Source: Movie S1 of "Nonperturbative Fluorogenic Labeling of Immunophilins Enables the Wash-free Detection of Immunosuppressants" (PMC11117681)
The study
The authors make diazonium salts of the green fluorescent dye BODIPY, meant to react with tyrosine residues, and test them on short peptides and on whole immunophilin proteins, with the aim of building optical sensors for immunosuppressant drugs.

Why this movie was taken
It belongs to the tests on a model peptide. No cells are filmed. The sample is self-aggregates of the synthetic, unlabelled peptide KLVYFAE (100 µM), a self-associating sequence derived from residues 16–22 of β-amyloid with one tyrosine. The aggregates are incubated with a para-substituted diazonium BODIPY (compound 9, 5 µM) at pH 9, and the dye is not washed out. Green is BODIPY fluorescence (excitation 488 nm). The file is a single fluorescence panel, 502 by 485 pixels, 341 frames; the bright-field view in the related figure is not shown in the frames seen. No clock, label or scale bar is visible, and the frame interval and exact time of dye addition are not given.

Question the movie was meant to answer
Does the green signal in and around the peptide aggregates change during incubation with the dye, and if so where and how?

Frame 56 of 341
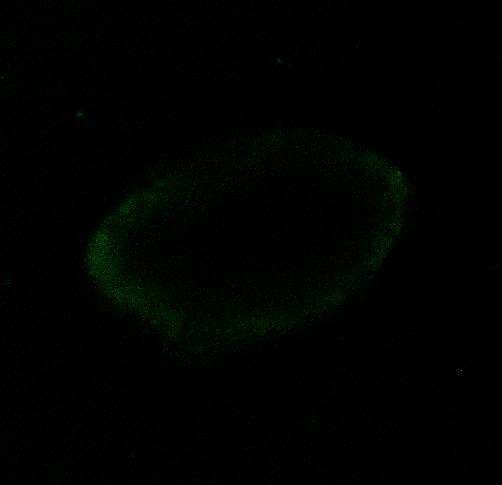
The system is a self-assembled body of KLVYFAE, a variant of the β-amyloid core in which tyrosine replaces one of the two phenylalanines. The parent KLVFFAE stacks into antiparallel β-sheets that laminate into larger fibrils or tubes (PMC8024549); whether this variant packs the same way is not shown. The tyrosine is the intended target. At pH 9 a small share of its phenol is deprotonated, and phenolate is the form that attacks a diazonium to make a covalent azo bond. The experiment asks where, and how, BODIPY signal develops as the dye meets this dense peptide.

The aggregate begins with no detectable BODIPY signal, and its surface is the first part to light up. Signal emerges near frame 18 at one end, runs round the whole contour within about ten frames, and by frame 56 forms a broad, uneven rim, strongest at the two ends, around a nearly dark core. A fluorescent particle drifts past near frame 10, before the aggregate itself is visible, so some emissive dye or labelled peptide is already present. The solution shows only a trace of signal although dye was not washed out, so free dye is probably poorly emissive or too dilute to detect. The rim fits dye arriving from outside and being held, or becoming brighter, in the outer peptide layer. The core may be unreached, hollow or non-emissive; without bright field I cannot tell. Fluorescence alone also cannot separate azo coupling from hydrophobic adsorption.

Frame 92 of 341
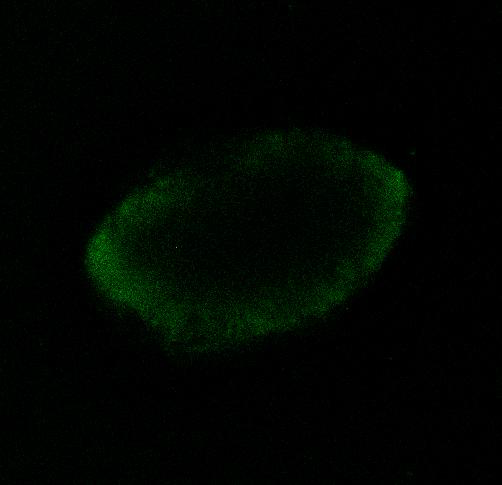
The aggregate is steadily gaining BODIPY signal, and the gain is spreading inward from its surface. The peripheral layer brightens gradually, without a burst, and its inner edge reaches deeper, most clearly at the two ends and along the lower flank. The outer outline barely changes, so added peptide growing outward is unlikely to explain the rise. Dye is probably diffusing in and being retained by the outer peptide, which would slow its advance; conversion of already bound dye to a brighter form would also fit. Some of the apparent widening could be a pre-existing faint gradient rising above detection.

The core now shows a slight haze but stays much darker than the rim, which favours slow access a little without excluding low peptide density there. The upper flank remains patchy, perhaps from uneven packing or permeability. The solution stays dark, so the gain belongs to the aggregate. The outside specks come and go, so they are probably drifting particles.

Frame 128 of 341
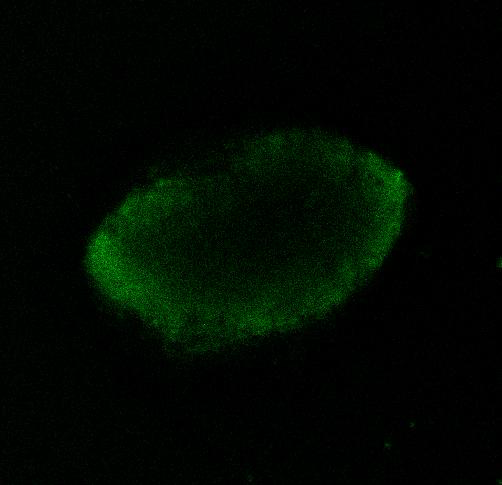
The aggregate keeps loading from its surface inward, and BODIPY signal now grades smoothly into much of the former dark core. Rim and interior brighten together at a gradual pace; the inner haze reaches furthest from the brighter end and the lower flank, leaving the darkest region off-centre toward the opposite end. Fast, irreversible capture at a limited number of sites would more likely give a saturated rim behind a sharp front. This soft gradient better fits slow capture or reversible binding as dye percolates between the packed sheets. With 20 peptides per dye overall, tyrosines need not run out.

A completely empty or permanently non-emissive core is now less likely, although out-of-focus light from brightening layers above and below could add haze. The upper flank's dim gap stays in place, pointing to local peptide packing. Two small fluorescent particles outside drift together while the aggregate stays put, so slow flow probably carries them; they may be peptide fragments or dye precipitate.

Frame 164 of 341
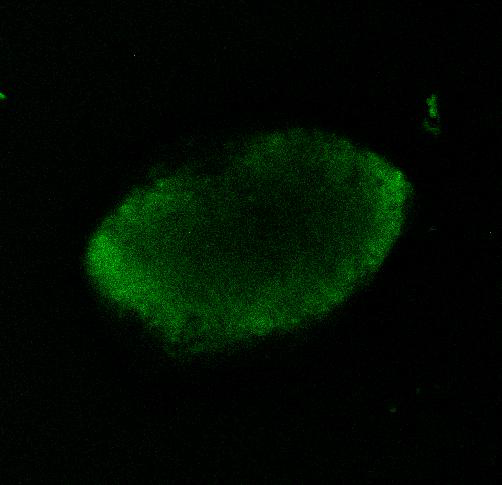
The aggregate keeps accumulating BODIPY signal, and its interior continues to fill: haze from the brighter end and lower flank extends further across the core, shrinking the darkest zone toward the opposite end. The core now gains about as much as the rim over the same frames, and the rim is also still brightening, so the outer peptide has not visibly saturated while dye moves inward. That continues to favour gradual penetration with slow or reversible retention, though azo coupling remains unproven.

A small dim pocket within the lower flank persists, but it gains some signal along with the peptide around it and is well above the solution. It is probably a thinner or poorly binding patch, or a void partly veiled by labelled peptide above and below. Because it stays resolved, out-of-focus light is less likely to explain all of the core's haze, although less labelled material overlies the flank than the core.

Outside, an irregular cluster emerges beside the aggregate's far end and brightens over roughly 25 frames while drifting in the same direction as the two faint specks. It is probably a labelled peptide fragment or dye precipitate carried into focus, rather than newly assembled or suddenly labelled peptide.

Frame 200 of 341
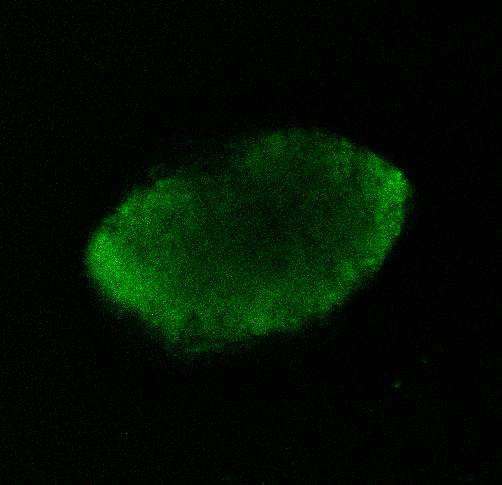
The aggregate continues to load with BODIPY at a gradual pace, and its interior is still catching up. Signal from the brighter end now merges into a broad haze over that half of the body, while the least-filled zone remains off-centre toward the opposite end. The core as a whole has reached about half the brightness of the outer shell. The rim at both ends and along the lower flank also brightens modestly, so dye supply and peptide binding capacity do not look exhausted, and uptake or brightening outpaces any bleaching.

The pocket in the lower flank keeps roughly the same contrast with the thin labelled strip on its outer side: both brighten slightly, and the pocket stays far above the outside solution. Since signal surrounds it so near the surface, slow dye access is a poor explanation; it is more likely a patch of sparse peptide than an empty, solvent-filled gap, unless light from other planes veils it. The persistent upper-flank gap may likewise be thin or missing peptide in this plane.

The outside cluster drifts on and fades from view while the aggregate gains signal, which fits a particle leaving focus rather than one losing its dye.

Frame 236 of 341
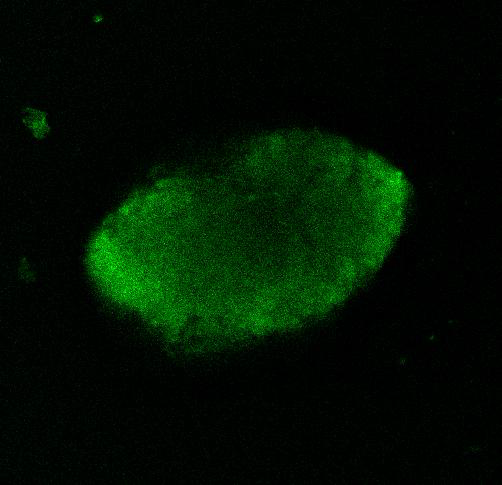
The aggregate continues to take up or brighten BODIPY throughout its body, as fast overall as in the previous interval. The deep interior now gains more than the rim, whose rise has slowed to roughly half its early pace. The outer peptide may be nearing what it can hold, or bleaching or self-quenching of crowded dye may offset new binding, while dye still spreads inward. The inner haze spans most of the interior, yet the darkest point, off-centre toward the upper flank and far end, is still only about a third as bright as the outer shell. The outline stays fixed, so dye is still working through existing peptide.

The lower-flank pocket and the strip outside it keep their positions and contrast while both brighten slightly, supporting a fixed feature of the peptide.

A flaky cluster comes into focus beyond the brighter end, with patchy signal across its width and no dark core. If it is peptide, its short diffusion path would let dye reach the middle sooner. Its outline and pattern change as it drifts through focus, however, so it gives only weak support for access-limited filling in the large body, and dye precipitate remains possible. A second cluster is just appearing behind it. Particles on both sides drift the same way past the stationary aggregate, strengthening the case for slow flow.

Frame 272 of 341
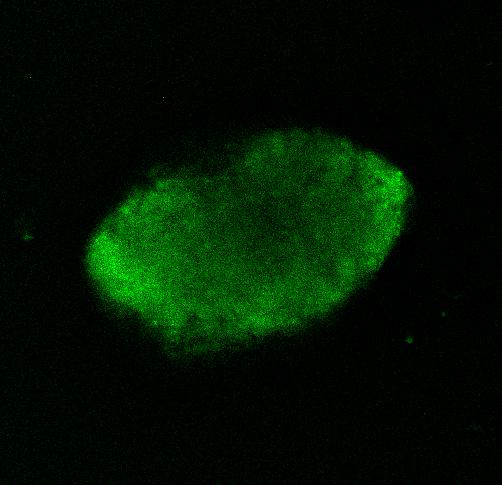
The aggregate is still accumulating BODIPY at close to its earlier overall pace, and the gain has shifted further into the interior. The core rises about as much as in any earlier interval, whereas the rim rises by only about half as much, within an unchanged outline. This inward shift is what continuing entry and retention would give as the outer peptide approaches a balance with its surroundings, though gradual brightening of dye already inside would also fit.

The inner minimum has become brighter but has not closed, and its dim zone runs toward the upper-flank gap. Dye should have a short path there, so slow access alone is a poor explanation; sparser peptide probably contributes, alongside the gradual filling seen earlier. The lower-flank pocket and strip keep their place and brighten little.

Beyond the brighter end, one cluster fades as a second brightens, breaks into patches and shrinks to a speck while drifting the same way. It is probably crossing the focal plane, so its changing pattern reports which section is in view rather than dye moving within it.

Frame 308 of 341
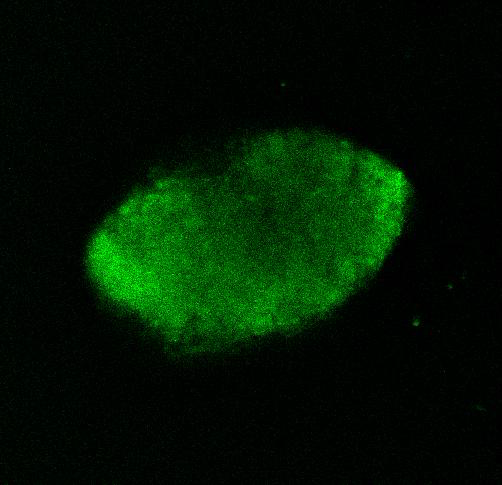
The aggregate is still gaining BODIPY signal, somewhat more slowly than before, and most of the slowing lies in its outer layer. The rim gains well under half of what it gained early on, while the core gains twice as much as the rim and reaches about 70% of the outer shell's brightness. A shortage of dye everywhere is therefore an incomplete explanation. Outer sites nearing capacity, or bleaching and self-quenching of crowded dye offsetting new binding, could each slow the rim first. Falling supply from solution could do so too if dye already held keeps moving inward, for instance because diazonium ions convert to less reactive diazotates in alkaline solution.

The upper-flank gap and the notches in the lower flank stay in place as their surroundings brighten, supporting uneven peptide packing as the source of the remaining pattern. The off-centre minimum also persists, although it too is brighter.

Particles on both sides keep drifting the same general way but diverge slightly around the aggregate, as expected if slow flow parts around it. The drift has become slower over the movie, so it may be the dying motion left from mixing, and any help it gives in resupplying dye at the surface would be shrinking.

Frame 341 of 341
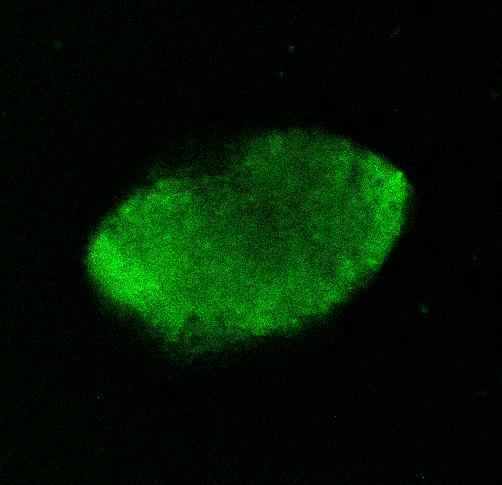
The aggregate is still loading with BODIPY at the end, more slowly than in mid-movie but without reaching a plateau. Each frame adds too little to see by eye, yet over this interval the whole body gains several per cent, and the core gains more than twice as much as the rim. The slowing is again strongest at the surface; saturated detection contributes little, because only a small share of the brightest end is near the ceiling. The core now averages about three-quarters of the outer shell's brightness.

The signal has not evened out. The off-centre minimum is still less than half as bright as the outer shell, and the upper-flank gap remains dim. Because the interior was still filling at the last frame, the minimum may be partly peptide that dye has yet to load fully. The gap lies at the surface and has brightened much less than its neighbours, so it more probably marks sparse peptide. The lower-flank notches keep their contrast within a fixed outline.

A few more faint particles appear around the aggregate, probably drifting into focus, while the solution between them stays nearly dark. Over the movie, BODIPY signal has built up in the aggregate from the periphery inward, consistent with dye entry and retention. Showing azo coupling would need washout, a tyrosine-free peptide or mass spectrometry.

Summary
KLVYFAE peptides self-associate, probably through β-sheet stacking as in the parent KLVFFAE (PMC8024549), into a dense body that the dye must enter from solution. At pH 9, a tyrosine phenolate can attack the diazonium and form an azo bond, but hydrophobic adsorption could also hold BODIPY. Times are frame numbers only, because the interval is not given. The aggregate is undetectable at first; its surface lights up from about frame 18, and by frame 56 it carries a weak rim around a nearly dark core. By frame 128, the rim is brighter and signal grades inward, and by frame 200 the core averages about half the brightness of the outer shell. From there the rim slows while the core keeps filling, reaching about 65% of the shell at frame 272 and 76% at frame 341. Loading is slower at the end but has not stopped, and an off-centre minimum remains. The outline stays fixed, so existing peptide gains signal rather than new peptide being added. Gradual dye entry with slow or reversible retention is the simplest explanation, although brightening of dye already bound could contribute. Apart from drifting particles, the solution gains only a faint haze, about a twentieth of the aggregate's mean signal at the end.

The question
Yes, BODIPY signal changes. The aggregate gains signal first at its periphery, especially the two ends, and then through its interior, while the solution stays nearly dark. Frames 18 to 56 show the onset, frames 56, 128 and 200 the inward spread, and frames 272 and 341 the continued filling of the core as the rim slows. The movie answers where and how the signal changes clearly for this one aggregate in one plane, but only partly for the cause. It cannot separate azo coupling from adsorption, or dye arrival from brightening in place. Real rates, and the reason the rim slows, remain uncertain without a clock, the time of dye addition or a bleaching control; the brightness ratios also assume a linear display.

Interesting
First, the solution stays nearly dark although dye was not washed out. BODIPY may be quenched when free and emit when held in peptide, as one amine-bearing BODIPY probe is thought to do on amyloid-β aggregates (PMC7760207), or the aggregate may simply concentrate it. I am moderately sure of the contrast but unsure of the cause, because azo groups often quench fluorophores, including when attached directly to the BODIPY core (PMC9100661); the effect depends on how the two are joined. Spectra and lifetimes of free, adsorbed and coupled dye would test this.

Second, the gain moves inward: the rim's rise falls steadily after the first third, while the core's rise grows until late in the movie, without a sharp front. This suggests slow capture or reversible binding; I am moderately confident. Photobleaching recovery, washout and a tyrosine-free KLVFFAE control would separate mobile from fixed dye, and z-stacks would exclude out-of-focus haze.

Third, the bright ends, upper-flank gap and off-centre minimum persist as the aggregate loads. The gap probably reflects sparse peptide, because it lies near the surface, where dye access should be easy. The minimum lies deep and was still filling, so access may also matter there. The solution haze is stronger on the side of the brighter end, so uneven illumination or dye supply may add to the difference between the ends. I am fairly sure of the pattern and less sure of its cause. Bright-field z-stacks, an independent amyloid dye and electron microscopy would test it.

